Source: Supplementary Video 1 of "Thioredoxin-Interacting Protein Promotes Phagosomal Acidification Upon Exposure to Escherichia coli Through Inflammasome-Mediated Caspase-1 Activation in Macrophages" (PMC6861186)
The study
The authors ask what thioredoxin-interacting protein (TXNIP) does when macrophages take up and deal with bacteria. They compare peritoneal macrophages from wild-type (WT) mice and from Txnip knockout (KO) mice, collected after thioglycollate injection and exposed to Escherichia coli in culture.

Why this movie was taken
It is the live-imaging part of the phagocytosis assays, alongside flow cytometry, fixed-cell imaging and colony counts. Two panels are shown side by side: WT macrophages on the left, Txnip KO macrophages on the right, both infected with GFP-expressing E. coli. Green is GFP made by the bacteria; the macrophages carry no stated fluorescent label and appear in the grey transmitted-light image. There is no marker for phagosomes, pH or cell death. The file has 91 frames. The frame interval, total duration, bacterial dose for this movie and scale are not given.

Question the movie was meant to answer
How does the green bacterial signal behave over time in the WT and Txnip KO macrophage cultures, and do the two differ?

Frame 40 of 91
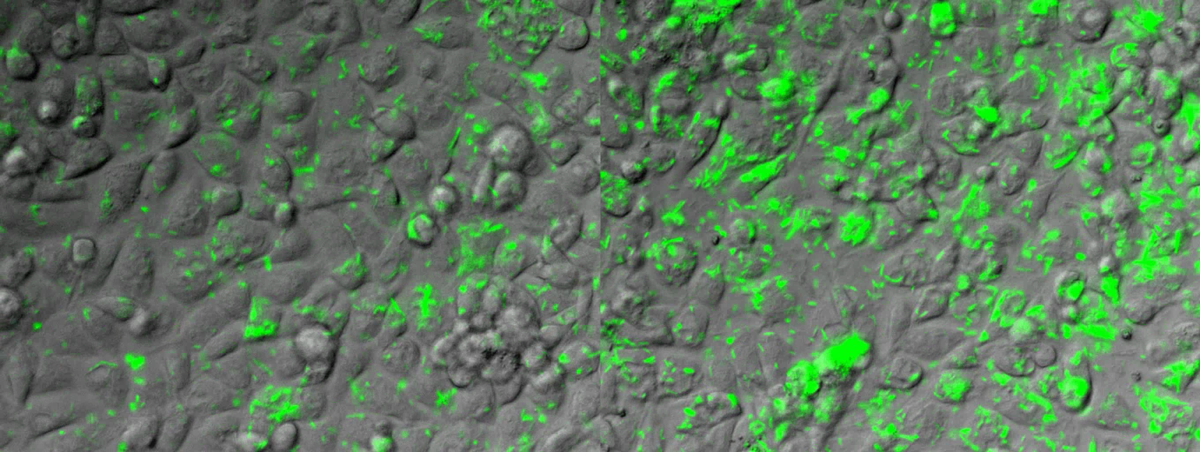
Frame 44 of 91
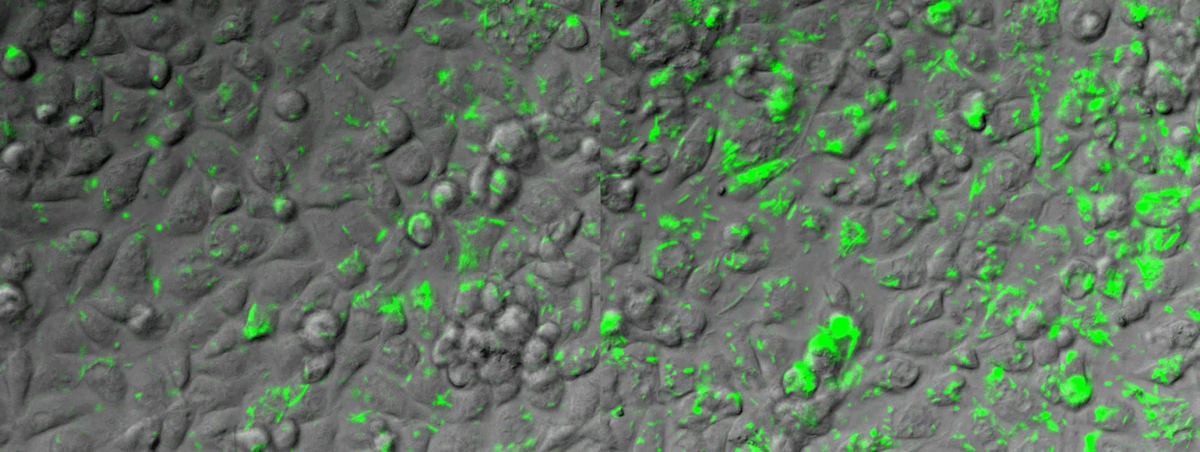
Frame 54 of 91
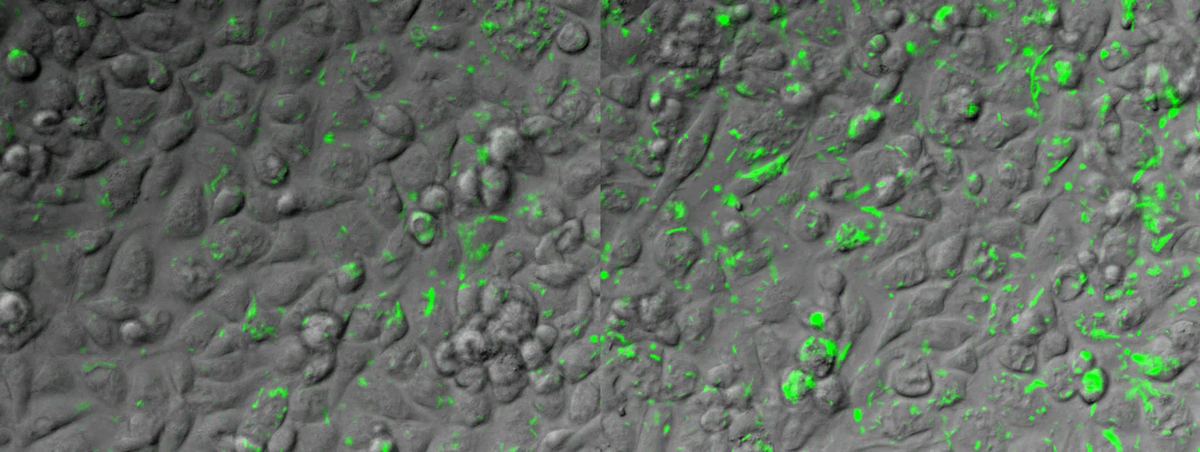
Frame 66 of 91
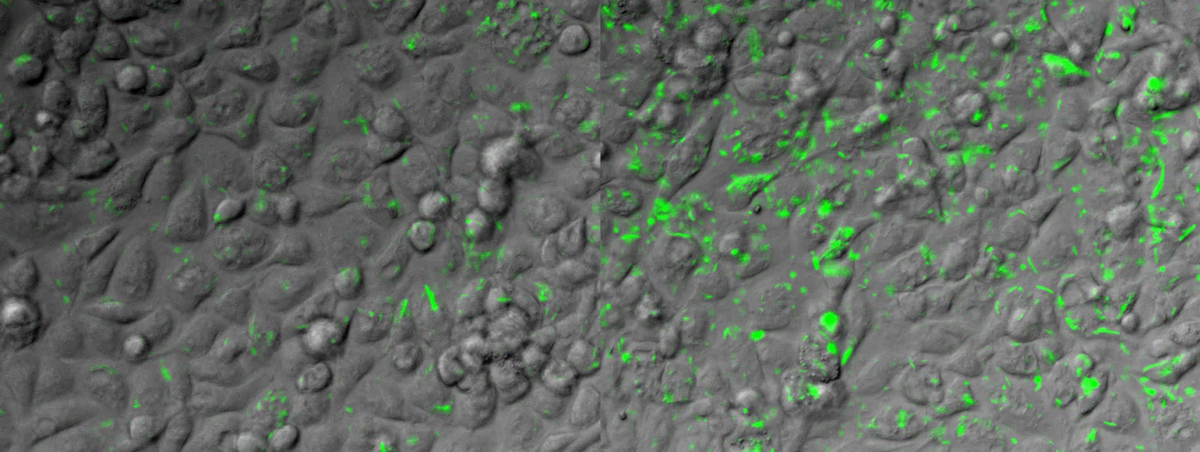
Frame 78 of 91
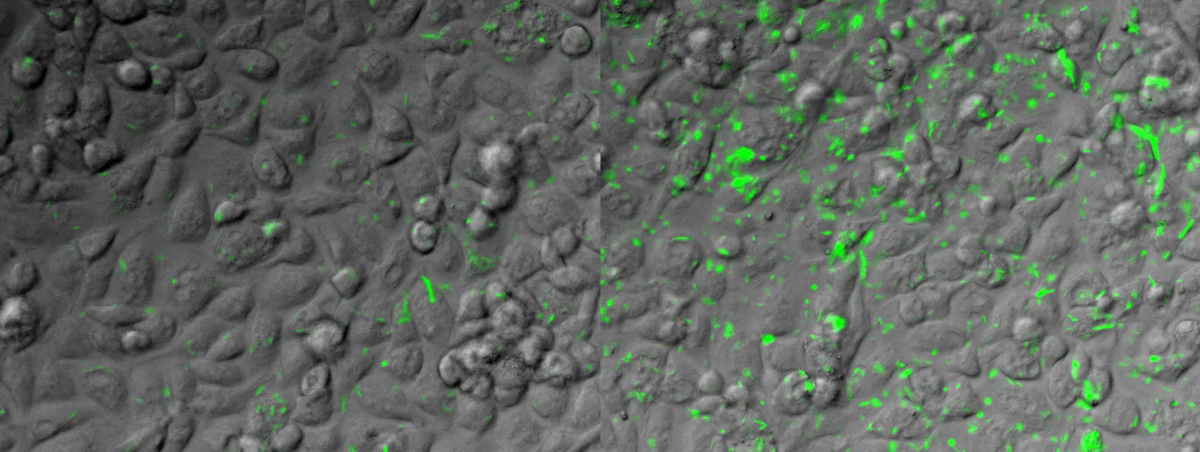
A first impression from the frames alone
Bacteria-loaded KO macrophage changes abruptly from a smooth sphere to a coarse granular body, with bacteria scattered at its edge. Seen: at frame 55 the cell is smooth and round with GFP over part of it. By frame 57 the outline is irregular, dark granules fill it and bright rods lie around it. By frames 60-66 it is a coarse granular, roughly rectangular body that stays in place to frame 91 with little GFP. The notes describe slower darkening through digestion or shedding. The speed and loss of outline also suggest membrane failure. Inference: an overloaded macrophage may have ruptured and released bacteria. KO coverage stops falling and rises from about frame 55, but one cell cannot explain a field-wide change and focus may contribute. A spreading, living cell full of residual bodies would look similar.

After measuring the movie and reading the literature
A bacteria-covered macrophage flattens; rupture not shown
One of four rounded, bacteria-loaded macrophages followed in the knockout panel loses its round shape over about eight frames and becomes a flat, grainy block, but the movie cannot tell whether it died, and a burst of released bacteria is not established.

Two limits come first. No death dye was used, so membrane failure cannot be tested. The nearest substitute, stillness of the cell's interior, did not support death: at every stage this cell was between the 46th and 85th percentile of 54 positions in the panel.

What is seen is real but rests on one cell. A rounded, bacteria-coated macrophage in the Txnip KO panel keeps a raised outline up to frame 54, loses it at 55-59, and by 62-66 is a flatter, coarse granular body that ends as a rectangular block. Focus is steady and the new form lasts. Of four rounded loaded KO cells found among the greenest sites, only this one did so; one spread smoothly and two did not collapse. The single WT counterpart stayed round. Nothing can be said about genotype.

The description needs correcting. The cell was already granular before frame 55. The change took about eight frames. Its green had halved beforehand, and a neighbour lost green along a similar course while staying round, so loss of green does not require collapse. The largest rod at its edge was already there. The field-wide rise in KO green is a flicker shared with WT (r = 0.72).

Release of bacteria is unresolved. Fine rods do appear near the cell at 59-68. A ring around it, with neighbouring cells masked, gained green to the 97th percentile of 96 positions, which counts for release. Starting from frames 44-49, however, the same ring is at the 80th percentile, because it had been dense before, and two unmasked rings are at the 47th and 85th. The flattening cell itself and the growing bright blob above could feed the masked ring; that is inference.

The likeliest cause, inferred from shape, is collapse of a dying or dead macrophage (about 0.40). A living cell settling down is close behind (about 0.30), supported by the loaded KO cell that spreads at 56-66. Rupture with release gets about 0.12.

The source paper uses the movie for the population difference only. Its text as read, Figs 1-4 and Supp Figs 1, 4, 5 and 6 do not show this event. Lysis of overloaded macrophages with release of bacteria is already documented for S. aureus, and live-imaged, dye-verified death after aggregate uptake for M. tuberculosis. What remains is one ambiguous possible example with E. coli.

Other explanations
R1. A living macrophage settling from a rounded state, with residual material; about 0.30. For: another loaded KO cell (1080,385) is round at 50-54 and spreads to a smooth teardrop by 56-66 with its green; A's texture is no stiller than the field. Against: A shows no smooth lamella and becomes a block. Untested: viability.

R2. Compression or engulfment by flat neighbours, A alive or dead; about 0.13. For: straight sides at 78-91. Against: no wrapping edge resolved.

R3. Rupture with bacterial release, the first reader's inference; about 0.12. For: new fine rods near A at 59-68; masked ring at the 97th percentile of 96 positions. Against: the same ring is at the 80th percentile from an earlier baseline, since it was already dense at 44-49; unmasked and outer rings are at the 47th and 85th; A itself flattens and the bright blob above it grows, which can feed the ring (inference); half the green was lost before the outline changed.

R4. Focus, overlap or display alone; about 0.05. Against: no sharpness step and the shape persists. Shared flicker does very probably explain the field-wide green rise.

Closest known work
Nearest: PMC4778410 (opened in passages). Macrophages overloaded with S. aureus accumulate viable bacteria with reduced phagolysosome acidification, lyse and release bacteria for reuptake. Same: the overload, lysis and release idea. Differs: S. aureus, mainly THP-1 cells. What is left as new here: only one unmarked E. coli-exposed KO cell that might be an example.

PMC5319838 (opened in passages): live imaging of macrophages dying after taking up M. tuberculosis aggregates, death timed by cessation of internal movement and checked with DRAQ7 in many cells. Differs: organism and validated death marker; the analogous stillness sign is absent here.

PMC6815039 (opened): live imaging of GFP corynebacteria with propidium iodide, macrophage death shown. Differs: organism, dye.

PMC10611922 (opened in passages): pyroptotic corpses keep organelles while losing soluble proteins; no bacteria followed. Relevant to a corpse keeping large contents.

Searches on TXNIP with macrophage death and on rounding and respreading gave no direct match.

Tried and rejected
KO coverage rise as a consequence: rejected, shared flicker. Local release: three rings disagree (47th, 85th and 97th percentile; 80th with earlier baseline), so neither shown nor excluded. Granularity as the event marker: precedes it and does not rise. Stillness as a death sign: ordinary against 54 positions; two granular bodies overlap A as well. Automatic outline from texture: merged neighbours and was discarded, so outline is judged by eye. Other granular bodies: WT at 530,40 was granular from frame 1, WT near 260,420 became granular with scattered rods, KO at 755,440; none shows the sphere-to-block change.

